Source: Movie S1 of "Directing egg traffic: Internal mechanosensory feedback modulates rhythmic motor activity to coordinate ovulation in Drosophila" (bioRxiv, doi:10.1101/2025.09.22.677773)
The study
The authors examine a pair of multidendritic neurons in the lateral oviducts of adult female Drosophila (mdn-LO, one per lateral oviduct, labelled by tmc-GAL4) and ask what they do during egg transport, using genetics, dissection and calcium imaging.

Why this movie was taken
To follow calcium at the mdn-LO cell body while the surgically exposed lateral oviduct moves spontaneously. tmc-GAL4 drives the calcium sensor GCaMP6m (brighter when calcium rises) and, in the described experiment, tdTomato as a control for movement. Confocal microscope, 10x or 20x objective, single panel, 512 x 512 pixels. The frames seem to show fluorescence in a blue-to-yellow colour scale over a purple-tinted transmitted-light image; the colour scale is not explained, and it is unsure whether tdTomato is displayed. No labels, clock or scale bar; frame interval not given. Many frames are duplicates (about 450 distinct of 900). The authors note that tissue can shift along the Z-axis, which can affect the signal.

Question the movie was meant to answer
Does the calcium signal in the mdn-LO neuron change over time, and is there any relation to movement of the lateral oviduct?

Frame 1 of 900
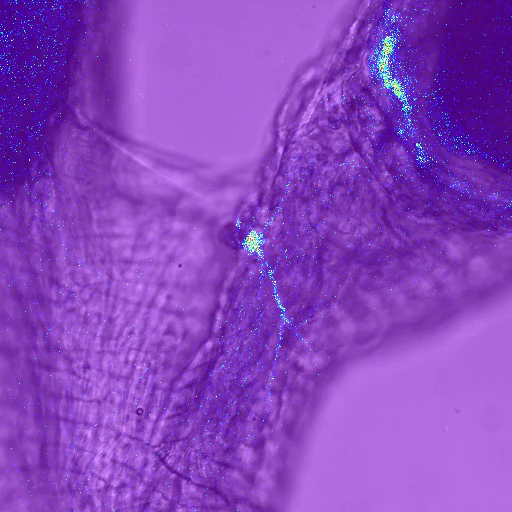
The lateral oviduct is a muscular tube that carries each ovulated egg from its ovary to the common oviduct. Striated muscle wraps its epithelium and, in Drosophila generally, contracts and relaxes under neuromodulators such as octopamine. Here the dense, dark masses at the upper ends are probably the ovaries, and the two ducts seem to converge below; fine cross-banding in the wall of one fits its muscle sheath.

One mdn-LO neuron sits on the other duct, at its inner edge near where the ducts meet. Its compact soma sends a thin process along the wall that forks farther on, and shorter stubs leave the soma. Multidendritic neurons elsewhere in the fly often sense stretch or touch, so a neuron spread over this wall could monitor its deformation; the experiment asks whether its calcium changes as the duct moves.

At this moment GCaMP6m signal is clear in the soma and weaker in the process, so the neuron is intact and expressing the sensor. One frame cannot separate resting calcium from activity, and the duct's contraction phase is likewise unknown. A second bright strand beside the ovary has no visible connection to this soma; it may be another tmc-GAL4 cell or autofluorescent tissue.

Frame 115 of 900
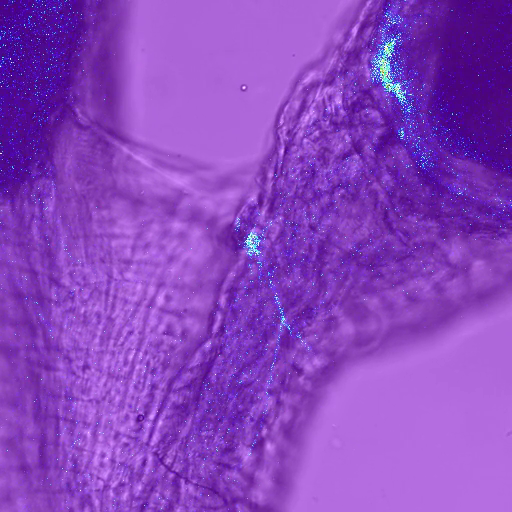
The mdn-LO neuron's calcium probably rose and fell twice. GCaMP6m signal in the soma and main process about doubled by frames 11–15, while both branches beyond the fork and the process toward the ovary brightened too, then sank back by about frame 55. The whole arbor brightened again around frames 79–89 and is now dimmer than at the start. Shared rises in soma and processes fit cell-wide calcium increases, perhaps through voltage-gated channels during firing, followed by calcium being pumped out and stored.

The second rise came with a brief movement at frame 79, when the neighbouring duct's fine muscle banding blurred and shifted before settling; the branches were brightening by frame 77, too close to call which led. The first rise had only a small wall shift just before it, so a rise does not need a clear contraction.

The strand beside the ovary held steady through both rises, arguing against a change in detection. Its slow dimming, by about a tenth over the interval, means bleaching or focus may contribute to the neuron's lower resting level.

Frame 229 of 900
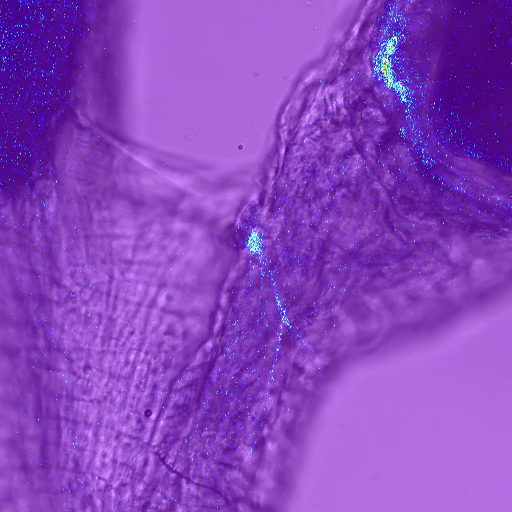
The mdn-LO neuron had three more calcium rises, and the oviduct twitched repeatedly. GCaMP6m signal rose across soma, main process and both branches around frames 133–149, 165–175 and 203–221, returning each time nearly to rest. The neighbouring duct blurred and shifted near its ovarian end at about frames 137–141, several times from 157 to 187, and at 211 and 219, then largely recovered, probably brief muscle contractions and relaxations.

The order is partly visible. In the first and third rises the branches and soma began brightening two to four distinct images before the twitch, so visible deformation did not start those rises. A shared motor drive, strain too small to see, or activity of the neuron itself could explain this. The twitch at frame 157 brought only a small rise in soma signal, and the one near 183 almost none.

The soma also jumped within the same image as the strongest twitches, but the outer branch beyond the fork dimmed at that moment. These opposite changes fit the wall tilting, so part of each jump is probably focus. The strand beside the ovary brightened little throughout.

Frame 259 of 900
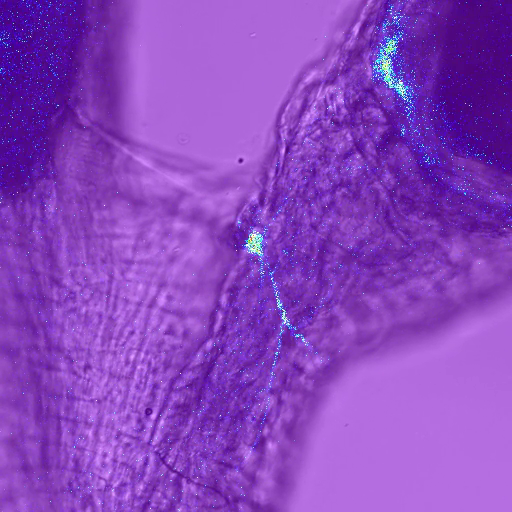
The mdn-LO neuron brightened in two steps that probably have different causes. At frame 243 the soma and main process jumped just as the neighbouring duct blurred and shifted near its ovarian end, while the outer branch beyond the fork faded. By frame 247 the duct was nearly back in shape and most of the soma's jump had gone. A change that reverses with the tissue, and has the opposite sign in one branch, fits wall tilt at least in part, although a brief calcium response to the movement is possible.

From frame 249 to 257 a second, slower rise followed with the wall almost still. Soma, main process and both branches now brightened together, as in the earlier rises. This is harder to blame on focus and fits calcium entering the whole cell, either as a delayed response to the twitch or as activity that recurs on its own.

The strand beside the ovary changed little, which supports a change within this neuron.

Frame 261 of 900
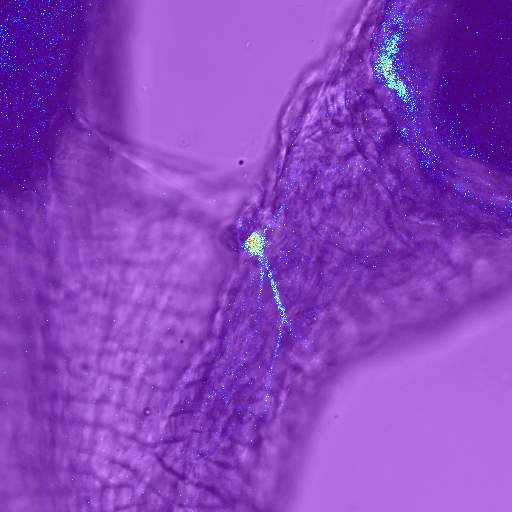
The oviduct began another movement while calcium in the mdn-LO neuron was already high. Within about one distinct image, the neighbouring duct lost its fine muscle banding and crosswise creases appeared where the ducts converge. In fruit flies the oviduct's muscle fibres run around the duct, and no longitudinal fibres were seen (PMC1526757). A contraction should therefore squeeze the duct rather than shorten it directly, so the creases may come from squeezing, from a contraction of the ovary's own sheath reaching the duct, or from tilting.

GCaMP6m signal in the soma and main process rose by roughly a third in this step. Because the elevated calcium preceded this movement, this contraction cannot have started it; at most it added to it.

The process toward the ovary and a thin process beside the main one became clearer, while the outer branch beyond the fork faded to a quarter of its signal. Opposite changes within one neuron fit parts of it moving into and out of focus, so much of the soma's gain may also be focus.

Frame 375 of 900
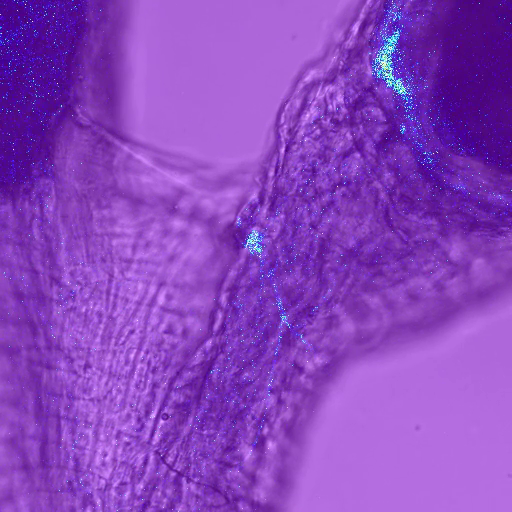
The oviduct relaxed and stayed nearly still, yet calcium in the mdn-LO neuron went through two more rises. By frame 280 the convergence creases had smoothed, the neighbouring duct had regained its fine muscle banding, and GCaMP6m signal in the soma and main process had fallen to rest. The whole arbor then brightened at frames 299–315 and again at 349–367. Each time the soma gained about 70–80% and the main process about doubled, both branches beyond the fork joined in, and the strand beside the ovary did not change.

The wall moved too little during these rises to be seen as a twitch. Visible contraction of either duct is therefore not needed for calcium to rise. The two peaks lie about 50 frames apart, close to the spacing of the rises before them, which suggests a rhythm in the neuron or in its input. Tension building in the wall without movement, or contractions in a part of the tract outside the view, could still drive it.

Soma and branches brightened in the same direction, unlike during twitches, so a calcium change is more likely than tilt.

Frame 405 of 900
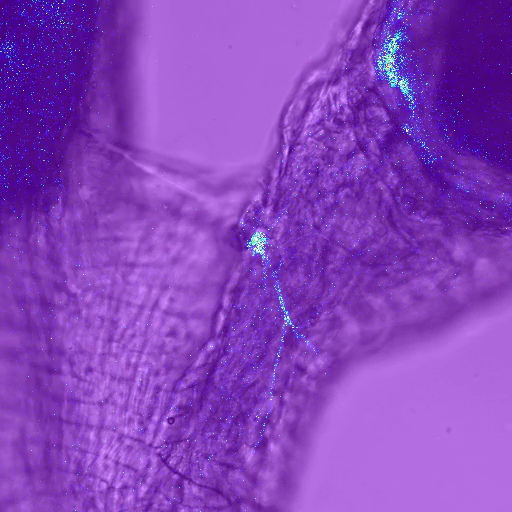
The tissue drifted slightly from about frame 379, then a larger movement began at frame 403, as the mdn-LO neuron entered another calcium rise. By now the neighbouring duct's ovary-side end has moved toward the convergence, farther than its lower wall, and the crosswise folds in that lower wall are more distinct. The upper duct is thus being compressed. Since oviduct muscle fibres run around the tube, a contraction of the ovary's sheath that drives its base into the duct is at least as likely as pull by the duct itself.

GCaMP6m signal has grown by about a quarter in the soma and more in the main process and both branches beyond the fork. The outer branch was already brighter at frame 401, one image before the large movement, and the rise comes about 50 frames after the previous one. It may therefore belong to the same recurring series rather than be a response to this movement, although the first steps are small.

The strand beside the ovary changed little, but the stub above the soma faded, so a depth shift probably contributes.

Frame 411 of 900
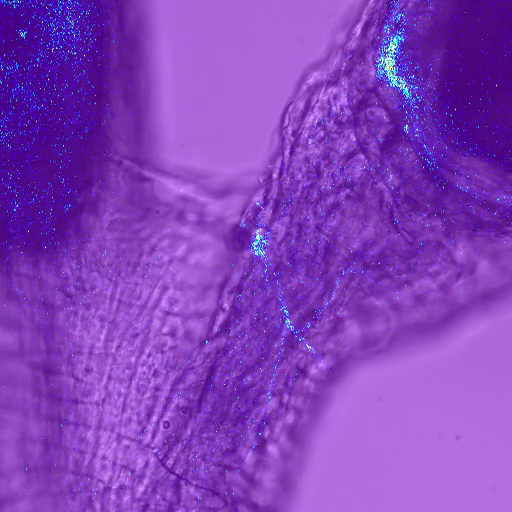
The neighbouring duct keeps being compressed, while GCaMP6m signal in the mdn-LO soma falls and that in its outer branch rises. The ovary advances steadily toward the convergence while the lower duct moves far less, and the duct's ovarian end bunches into finer folds. The ovary's own contractile sheath may be pushing its base into the duct; a push from outside the view would look similar.

The soma dims stepwise and the process between soma and fork weakens. Over the same images the outer branch beyond the fork brightens to about the level of earlier calcium peaks, and a thin branch running from the fork back up toward the ovary, barely visible before, becomes clear. A cell-wide fall in calcium should have dimmed these too, so calcium may still be high while the soma leaves the focal plane. The opposite changes fit tilting of the wall, and show that the arbor covers more of it than one focal plane reveals.

Increased signal over the advancing ovary is probably autofluorescence carried into view.

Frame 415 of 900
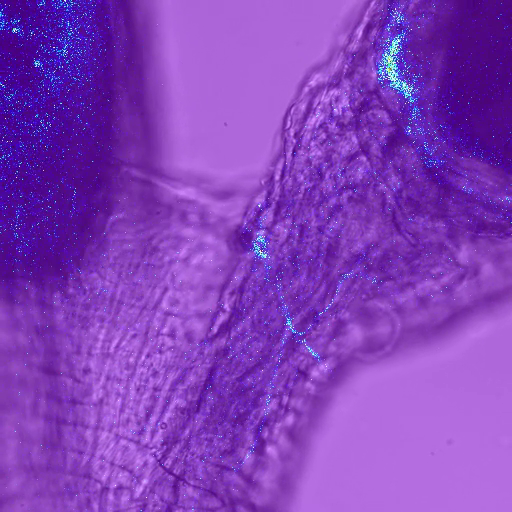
The neighbouring duct is still being compressed, with no new calcium rise readable in the mdn-LO neuron. The ovary advances farther toward the convergence, while the soma and lower duct move only a little, so the tissue between them is squeezed together. A push by the ovary's contracting sheath or from outside the view remains the likely cause.

GCaMP6m signal in the soma weakens slightly and becomes a rim around a dim centre. The centre is probably the nucleus, from which GCaMP is usually largely excluded, so the optical section may now cut through the cell's middle. The process below the soma fades, while the outer branch and the branch turning back toward the ovary sharpen, the latter now traceable farther along the wall. A rounded structure at this duct's outer edge also comes into focus. Together these favour wall tilt over a cell-wide calcium change, so the soma's dimming does not show that the neuron has gone quiet.

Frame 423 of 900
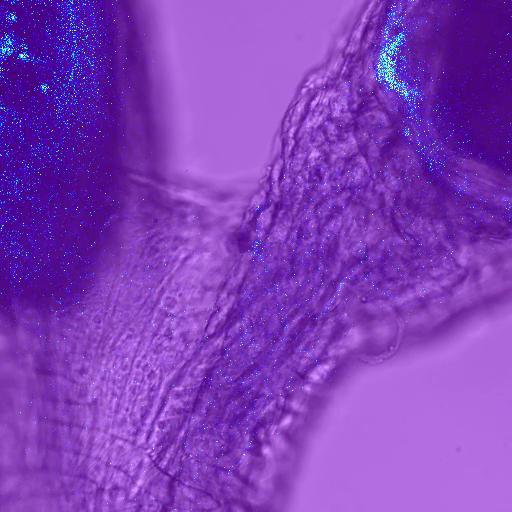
The mdn-LO neuron has almost left the focal plane while the neighbouring duct goes on being compressed, so its calcium can hardly be read. The GCaMP6m signal disappears in sequence. The soma and its lower process fade by frame 419, while the branch turning back toward the ovary is still sharp and the outer branch still visible; by now only a faint trace of the soma and scattered remnants are left.

Falling calcium could contribute, but it should leave the resting signal that showed this neuron throughout earlier quiet periods. Loss in turn along the arbor fits the wall tilting or sinking through the optical section. The neighbouring duct now shows a finer, stippled texture, as if another tissue layer had come into focus, and the strand beside the other ovary persists, so detection has not failed.

The ovary still advances toward the convergence, but in smaller steps, suggesting that whatever drives it in is weakening or meeting more resistance from the duct.

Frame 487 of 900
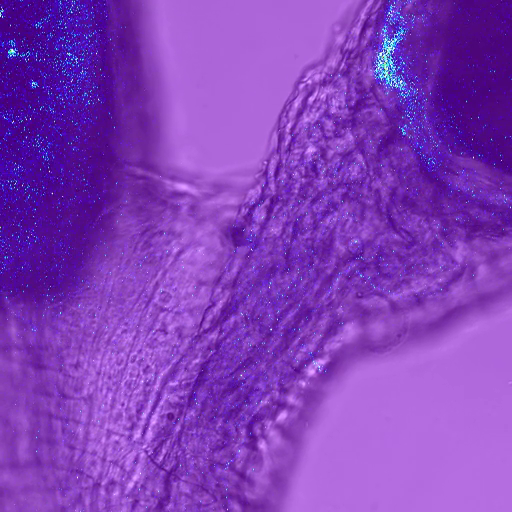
The mdn-LO neuron, though blurred, probably produced another calcium rise while the neighbouring duct stopped being compressed. Around frames 455–477, peaking near 461, GCaMP6m signal rose together at the soma, at the outer branch's end on the duct's far edge and along the branch that turns back toward the ovary. The soma about doubled and the outer end gained more, while the strand beside the other ovary stayed level. Separate parts of one arbor brightening together fit cell-wide calcium better than flicker, and the peak comes about 50 frames after the previous one. Only a slow drift accompanied its onset.

The ovary advances a little more until about frame 434, then creeps back slowly and stays close to the convergence. The ducts share much of that backward shift, so it is mostly whole-tissue drift, with perhaps slight relaxation. The ovary may be held in place by muscle tone in its sheath or simply rest in a new position with no active force.

The rounded structure at the duct's edge fades too, so depth is still changing and the size of the calcium rise cannot be trusted.

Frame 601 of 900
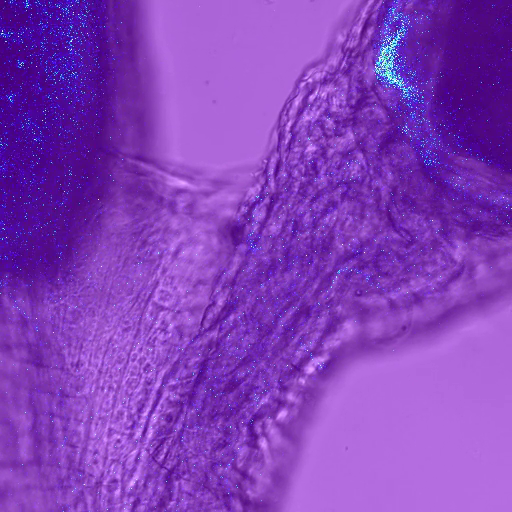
The mdn-LO neuron probably shows two more calcium rises, with no twitch of the wall. GCaMP6m signal at the soma about doubled near frames 519 and 571, and each time the outer branch's end and the branch turning back toward the ovary brightened within an image or two. That branch now continues as a thin curved process along a fold in the outer wall, so the arbor reaches farther toward the ovary. The strand beside the other ovary stayed level. Together with the rise near frame 461 these peaks lie about 50–60 frames apart. Such regular, cell-wide rises suggest a rhythm generated by the neuron or delivered to it, by synapses, modulators or tension that does not visibly move the wall.

The neighbouring duct is probably recovering very slowly. Its ovary creeps back from the convergence in small steps, while a ring-shaped landmark in the duct wall below hardly moves, so the stretch between them is lengthening. Loss of tone in the ovary's sheath or elastic recoil of the compressed duct could do this. The stippled layer in this duct now resolves into rows of small round outlines, probably epithelial cells beneath the muscle sheath.

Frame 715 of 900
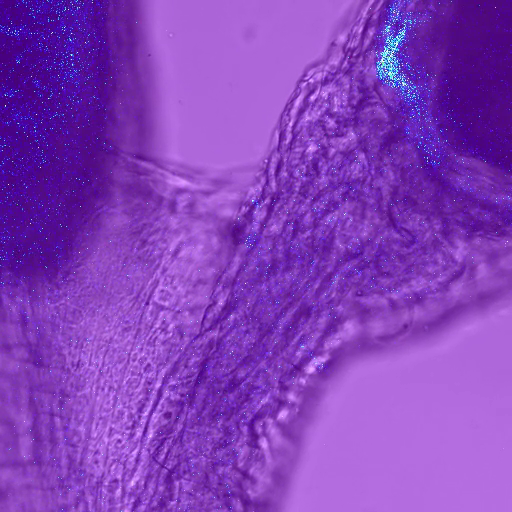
The mdn-LO neuron continues its regular calcium rises. GCaMP6m signal at the soma, the outer branch's end and the curved branch rose together near frames 623 and 673, about twofold or more, then fell together. The strand beside the other ovary did not follow. The spacing of about 50 frames matches the earlier peaks, which makes chance flicker or random depth shifts unlikely causes.

The relation to movement is loose. The wall was still during the first rise. The second began around frame 665 in a still wall; a small sideways twitch of both ducts followed at about 675–681, near and just after the peak. That twitch therefore did not start the rise, though the same drive could produce both.

The neighbouring duct's slow recovery has otherwise almost stopped without restoring its earlier length. Its ovary shifts only slightly while the ring-shaped landmark and the rows of probable epithelial cells stay in place. Muscle tone in the ovary's sheath may still hold it there, or the tissue may simply have settled; the two look alike.

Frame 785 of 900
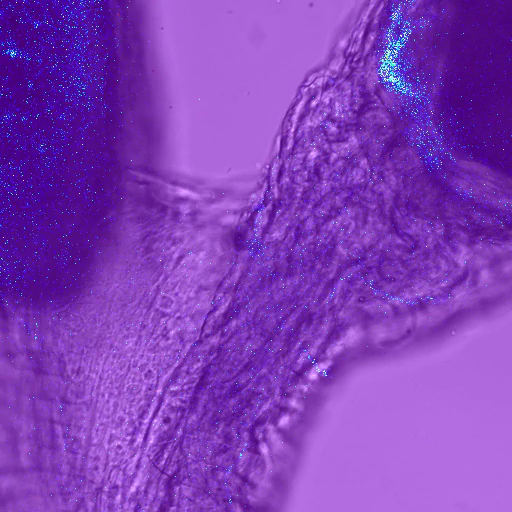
The mdn-LO neuron had one calcium rise in a still wall and then a second around the return of movement. GCaMP6m signal in the soma and the curved branch rose near frame 729, with a smaller rise at the outer branch's end, keeping the earlier spacing. The next rise began around frame 777–779, again about 50 frames on, and spread over soma, outer end and curved branch; the soma peaked near 783.

The neighbouring duct moved in two steps. A small shift of both ducts at about frames 769–775 advanced the ovary slightly; then by now the ovary has jumped toward the convergence, farther than the ring-shaped landmark in the wall below. That unequal motion fits the ovary's base being driven into the duct again, by its own contracting sheath or by a push from outside the view.

The second rise thus followed the first, small movement and preceded the large one. The small movement could have triggered it, but its timing is also what the ongoing rhythm predicts. The curved branch is clearer than in earlier rises, so the moving tissue probably also carried it toward focus.

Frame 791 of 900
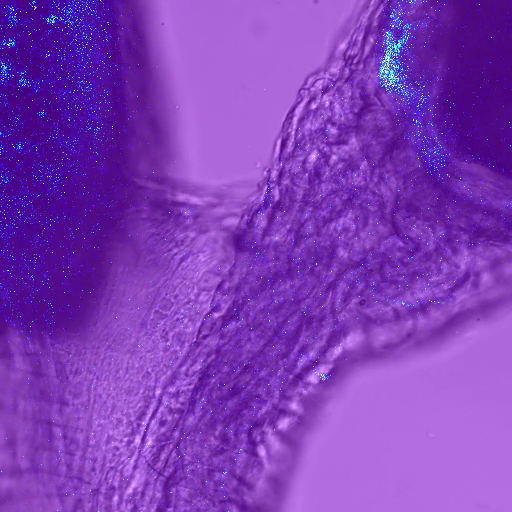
The ovary is driven farther into the neighbouring duct while the mdn-LO soma disappears from view. The ovary advances in successive steps toward the convergence while the ring-shaped landmark hardly moves, so the duct wall between them is being compressed or covered. This favours local compression over whole-tissue drift; contraction of the ovary's sheath or an outside push would look alike.

GCaMP6m signal at the soma falls to a quarter of its value over these few images, leaving a faint streak along the inner edge on the ovary side of the soma. The outer branch's end and the curved branch stay bright, peaking near frame 787 and weakening only slightly by now. Calcium is therefore probably still raised in the arbor, and the soma's loss is mainly wall tilt, as when it first left focus near frame 419. The rise was already under way before this advance, so it does not report how far the duct has been compressed.

The strand beside the other ovary stays bright, so detection has not failed. The stronger specks over the advancing ovary are probably autofluorescence.

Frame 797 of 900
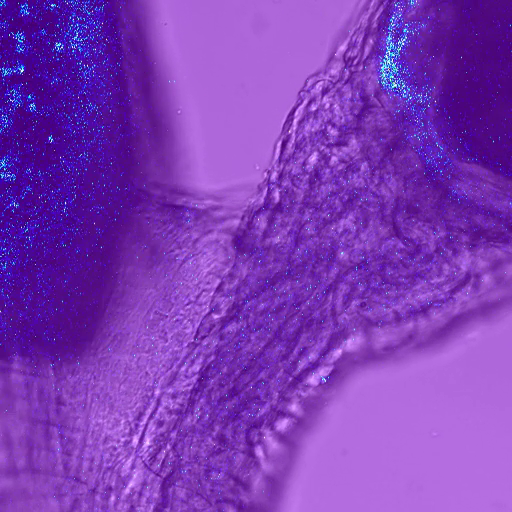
The neighbouring duct is still being compressed, while the mdn-LO neuron shows no new calcium rise. The ovary advances steadily toward the convergence by about the same amount as its own visible texture, whereas the ring-shaped landmark and the neuron's duct barely move. The tissue band bridging the ovary's base to the convergence shifts much less than the ovary, so the ovary is probably sliding over or pressing into the duct. Contraction of the ovary's own sheath fits, though a push from outside the view remains possible.

GCaMP6m signal along the inner edge has fallen to background flicker and the curved branch has dimmed, leaving mainly a weak outer-edge speck, the end of the outer branch. The end of the latest calcium rise probably contributes, but the rows of probable epithelial cells also blur, so a depth change is likely involved and sustained compression cannot be tied to calcium here. Brighter clusters in the ovary travel with it, supporting autofluorescence carried by the tissue rather than neuronal activity.

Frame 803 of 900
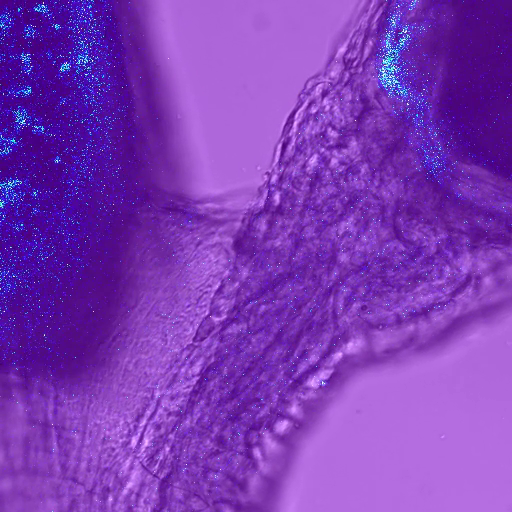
The neighbouring duct is still being compressed at a fairly steady pace, with no sign of slowing, and the mdn-LO neuron shows no calcium rise. Bright clusters in the ovary move toward the convergence in similar steps while keeping their arrangement, so the ovary travels as a unit. The bridging tissue at its base follows by only about a third as much, and the ring-shaped landmark hardly moves. The ovary's shadow now covers more of the duct, supporting sliding over or pressing into it. A sustained contraction of the ovary's sheath and an outside push would look the same.

The soma and curved branch stay at background, and only the weak outer-edge speck persists. The ring-shaped landmark sharpens as the ovary's base blurs, so depth is still changing unevenly. Continued compression therefore brings no detectable GCaMP6m increase even at that speck, the end of the outer branch. This suggests that calcium does not simply follow the amount of deformation, but with most of the neuron out of focus the evidence is thin.

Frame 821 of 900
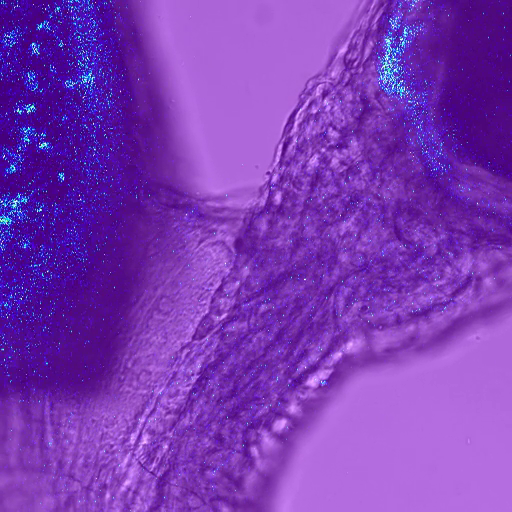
The neighbouring duct is still being compressed, but the movement is slowing. The bright clusters in the ovary advance toward the convergence in a rigid pattern, covering most of the distance by frame 812 and creeping in smaller steps afterwards. The ring-shaped landmark stays almost fixed and the bridging band follows only a little, so the extra displacement is taken up in the wall between, where curved folds now stand out just below the band. Contraction of the ovary's sheath may be approaching its limit, or the resistance of the compressed duct may be slowing it or an outside push; sharper focus could account for part of the new folding.

The mdn-LO neuron shows no calcium response to this slowing: the soma stays at background and the outer-edge speck hardly changes. A very faint signal lingers in the bridging band, but it could be autofluorescence or an unconnected process. With the soma out of focus, calcium at the end of the movement remains largely unknown.

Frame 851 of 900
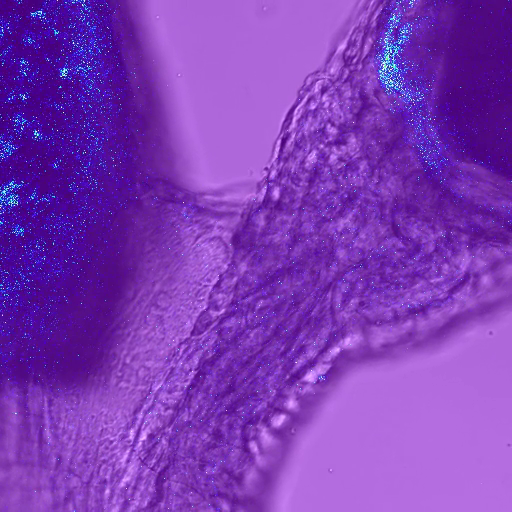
The mdn-LO neuron probably produced another calcium rise just as the neighbouring duct stopped being compressed. The outer branch's end brightened about threefold from frame 829, peaked near 833 and was nearly back to its earlier level by now, and the curved branch brightened weakly in the same period. The peak comes about 50 frames after the previous rise, so it keeps the neuron's rhythm. The soma stayed at background because it is out of focus. The wall was almost still when the brightening began, which argues against the turn of the movement as its cause, although only two small parts of the arbor can be read.

The ovary holds almost still through about frame 831, then withdraws from the convergence in small steps that continue up to now. Its clusters keep their arrangement, so it again moves as a unit. The neuron's own duct shifts the same way by roughly half as much, so part of the retreat is shared drift, but the excess means the wall between is lengthening. Loss of tone in the ovary's sheath or elastic recoil of the compressed duct could drive this; only a small part of the advance has been recovered.

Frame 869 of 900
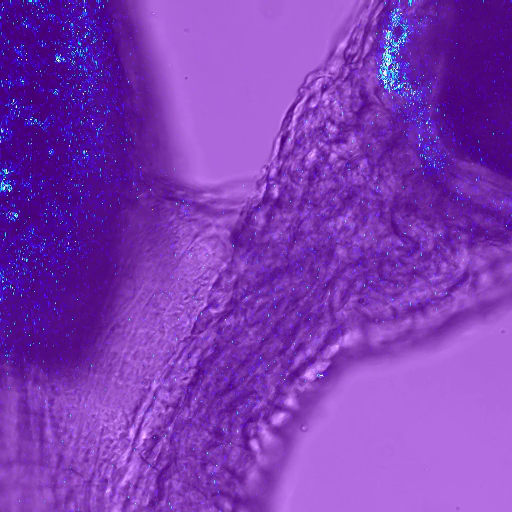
The neighbouring duct continues its slow recovery, and this stretch makes a real lengthening easier to defend. The ovary withdraws from the convergence in small, uneven steps, with its clusters keeping their arrangement. The outer-edge speck on the neuron's duct follows by only about a quarter as much, and the folds of that duct nearer its own ovary hardly move. Shared drift is therefore now a smaller part of the retreat than in the previous interval. The ovary's shadow uncovers some of the duct wall it had covered. Loss of tone in the ovary's sheath would explain this slow return, as would passive recoil of the compressed duct; the ovary is still short of its position before the compression.

The mdn-LO neuron shows no calcium rise during the retreat. GCaMP6m signal in the outer-edge speck, the end of the outer branch, only flickers at its low level, and the soma stays at background. A quiet gap here fits the neuron's rhythm, so it says little about whether the neuron senses relaxation.

